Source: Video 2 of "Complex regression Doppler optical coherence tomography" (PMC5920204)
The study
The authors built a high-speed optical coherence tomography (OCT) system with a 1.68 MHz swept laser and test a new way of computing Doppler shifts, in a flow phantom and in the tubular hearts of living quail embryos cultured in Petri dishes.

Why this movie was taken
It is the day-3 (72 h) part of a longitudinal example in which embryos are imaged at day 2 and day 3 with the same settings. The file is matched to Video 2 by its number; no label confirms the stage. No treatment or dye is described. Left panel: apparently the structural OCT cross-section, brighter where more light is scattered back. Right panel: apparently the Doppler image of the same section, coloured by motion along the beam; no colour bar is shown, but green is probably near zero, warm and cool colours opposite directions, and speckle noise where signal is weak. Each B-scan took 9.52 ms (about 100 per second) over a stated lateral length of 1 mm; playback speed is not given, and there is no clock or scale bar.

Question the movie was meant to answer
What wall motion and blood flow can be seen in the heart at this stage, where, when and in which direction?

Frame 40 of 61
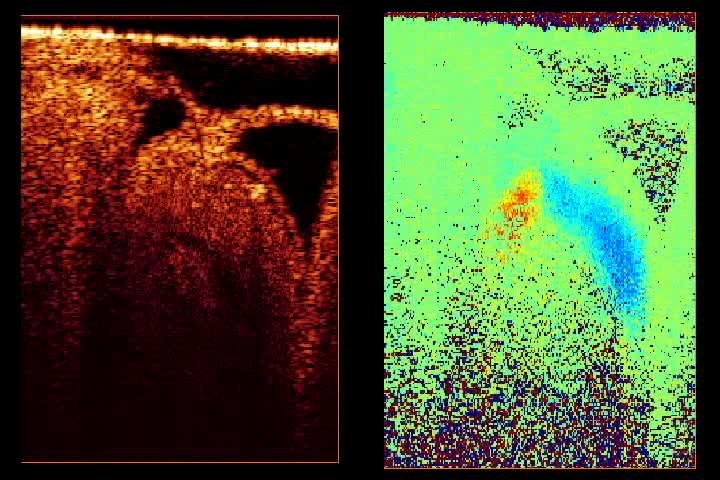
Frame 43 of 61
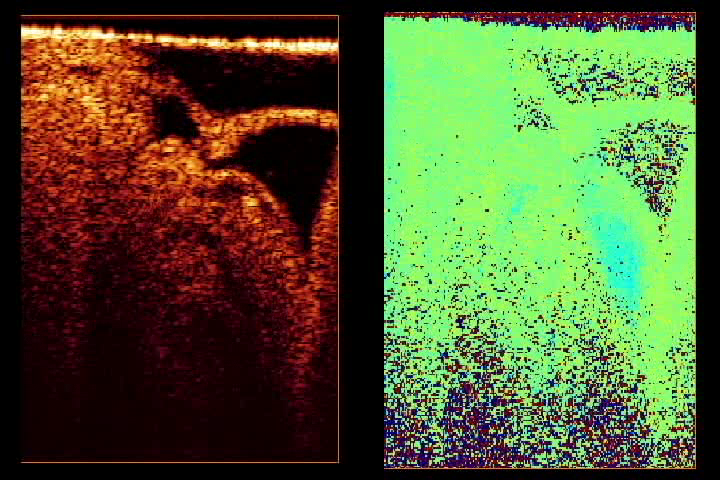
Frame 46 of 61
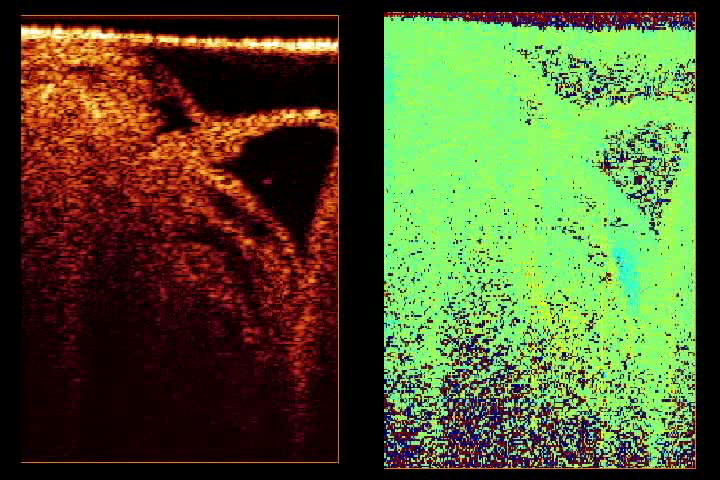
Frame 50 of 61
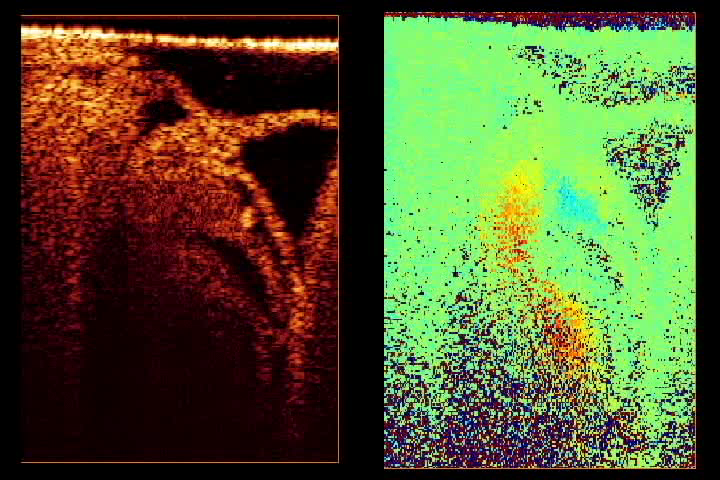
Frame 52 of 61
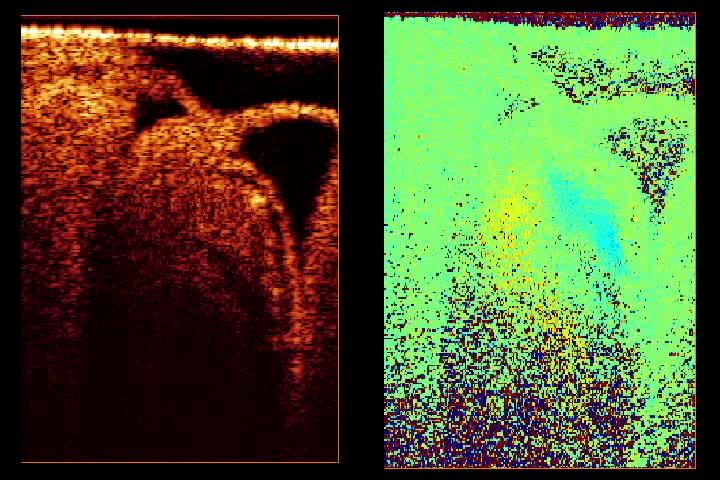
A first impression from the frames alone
The next inflow begins before the outer limb has emptied. Seen: a weak deep patch appears with the opposite sign while the outer limb still holds a narrowing streak of unchanged sign, and the same patch location grows into inflow. Inference: apposed endocardium and jelly may separate two successive boluses as a moving valve, making this stage partly peristaltic. Jelly is identified only by low scattering, and the patch lies where signal is poor.

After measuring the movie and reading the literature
Embryonic heart starts refilling before emptying ends
In one day-3 quail heart, motion in the inflow direction begins at the deep inlet in 4 of 4 beats while the previous beat's blood is still leaving the far limb, as expected if a contraction wave empties the tube from inlet to outlet.

An early embryonic heart is a looped tube without valves. Do its two ends take turns, or does the inlet begin to fill while the outlet still empties?

First, what is missing. Whether endocardium and jelly seal the bend cannot be tested in this movie: there is one plane, no histology and no perturbation. The day-2 movie did not repeat the overlap: in 0 of 2 inflow onsets is it clear, though plane and stage differ.

In this one day-3 heart the overlap is there in 4 of 4 end-systoles, the last one truncated. A weak deep patch carries the inflow sign (0.055-0.087 on the colour index, against 0.022 +/- 0.005 late in ejection) while 22-63% of outer-limb pixels still carry the outflow sign; afterwards that is 2-4%. Shifted same-depth controls stay at or below 0.032. It survives nine threshold settings, lasting 1-3 of about 15 frames. Frame 47 is just too late.

Is the early signal blood? Calibration on trackable walls gives about 0.005-0.006 index per pixel of motion per frame (n = 56 and 52 frames, r = -0.85 and -0.89). Tissue would have to rise 6-13 pixels per frame to produce the patch, yet the mound just above it drifts 0-3 pixels down. The patch also matches later strong inflow in position (r = 0.80), which Fig. 7b draws as entering blood. Against this, tracking within the dim patch failed, the mound did not work as a calibrator, and at onset (f28, f44) the patch's strongest window only narrowly exceeds other tissue. I leave 12% for wall recoil.

The simplest account, about 78%, is a wave emptying the tube from inlet to outlet, the inlet relaxing first. At this moment the bend is collapsed between dark layers and shows almost no axial signal. The wave itself and the seal are inferred. Two separate boluses exist at most at end-systole: in mid-filling of every beat the outer limb already moves while inflow continues, so the tube is then a conduit.

The source paper concerns the method and reports flow path and peak speed, not timing. The mechanism is reviewed in PMC6463132, and proximal-to-distal outflow closure was imaged in chick, PMC3402486. What remains new is the paired timing at inlet and outlet in one plane of one quail heart: a real, modest example of a known mechanism.

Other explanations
(1) Deep-wall recoil rather than blood, about 12%. Tested in a check: the mask excess of 0.033-0.065 would need tissue rising about 6-13 px per frame, while the fastest tracked wall motion was 8.5 px per frame and the mound just above the patch moved 0-3 px down per frame at f12-16, 28-31 and 44-48. Against this rejection: tracking inside the dim patch was erratic; the mound itself failed as a calibrator (slope of the wrong sign, r = 0.47, probably because flowing blood enters its box); and at onset frames the patch's strongest window barely exceeds other tissue. (2) Deep flow in another chamber or vessel with its own clock, about 6%: one plane cannot exclude it; Fig. 7b draws it as one path. (3) Noise, below 2%: flat shifted controls. (4) Frame blending or scan skew, below 2% (both sites lie in one 9.52 ms B-scan). (5) An open lumen out of plane at the bend: untested; it would refute the seal, not the overlap.

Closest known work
Nearest: PMC6463132 (opened; review): the ventricular tube contracts as a wave from inflow to the end of outflow, and jelly allows end-systolic occlusion and prevents backflow; cites Barry 1948, Patten 1948 and hyaluronidase work in rat. Same: wave, closed bend, jelly seal, and the proposed perturbation. Differs: the passages read give no paired inlet/outlet Doppler timing. PMC3402486 (opened passages): chick HH18 outflow tract by OCT, peristaltic-like, closing proximal to distal after ejection; inlet not timed in the passages read. PMC7403774 (opened passages): E9.25 mouse, suction plus pushing, near-zero flow when contracted. PMC6889516 (opened passages): HH25 chick, atrial contraction in synchrony with ventricular relaxation and no E/A division, which speaks against generalising the two-step inflow seen here. LEFT AS NEW: the paired timing of inlet onset and outlet emptying in one plane of one day-3 quail heart.

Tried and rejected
Median-only boxes diluted the patch, so a mask from peak-inflow frames was used. Tracking inside the deep patch and the static body gave erratic vectors and was not used; wall tracking worked and supplied the calibration. The mound failed as a calibrator. Times cannot be given in ms: 15 frames at 9.52 ms would be about 400 beats/min, implausibly fast, so the movie is probably subsampled. Speeds in mm/s would need the figure's +/-40 mm/s bar, which the movie does not show. The idea that overlap is absent at day 2 because of age was rejected as untestable with a different plane. Searches for a direct report of avian inlet/outlet overlap found none; older echo papers may lie outside this collection.

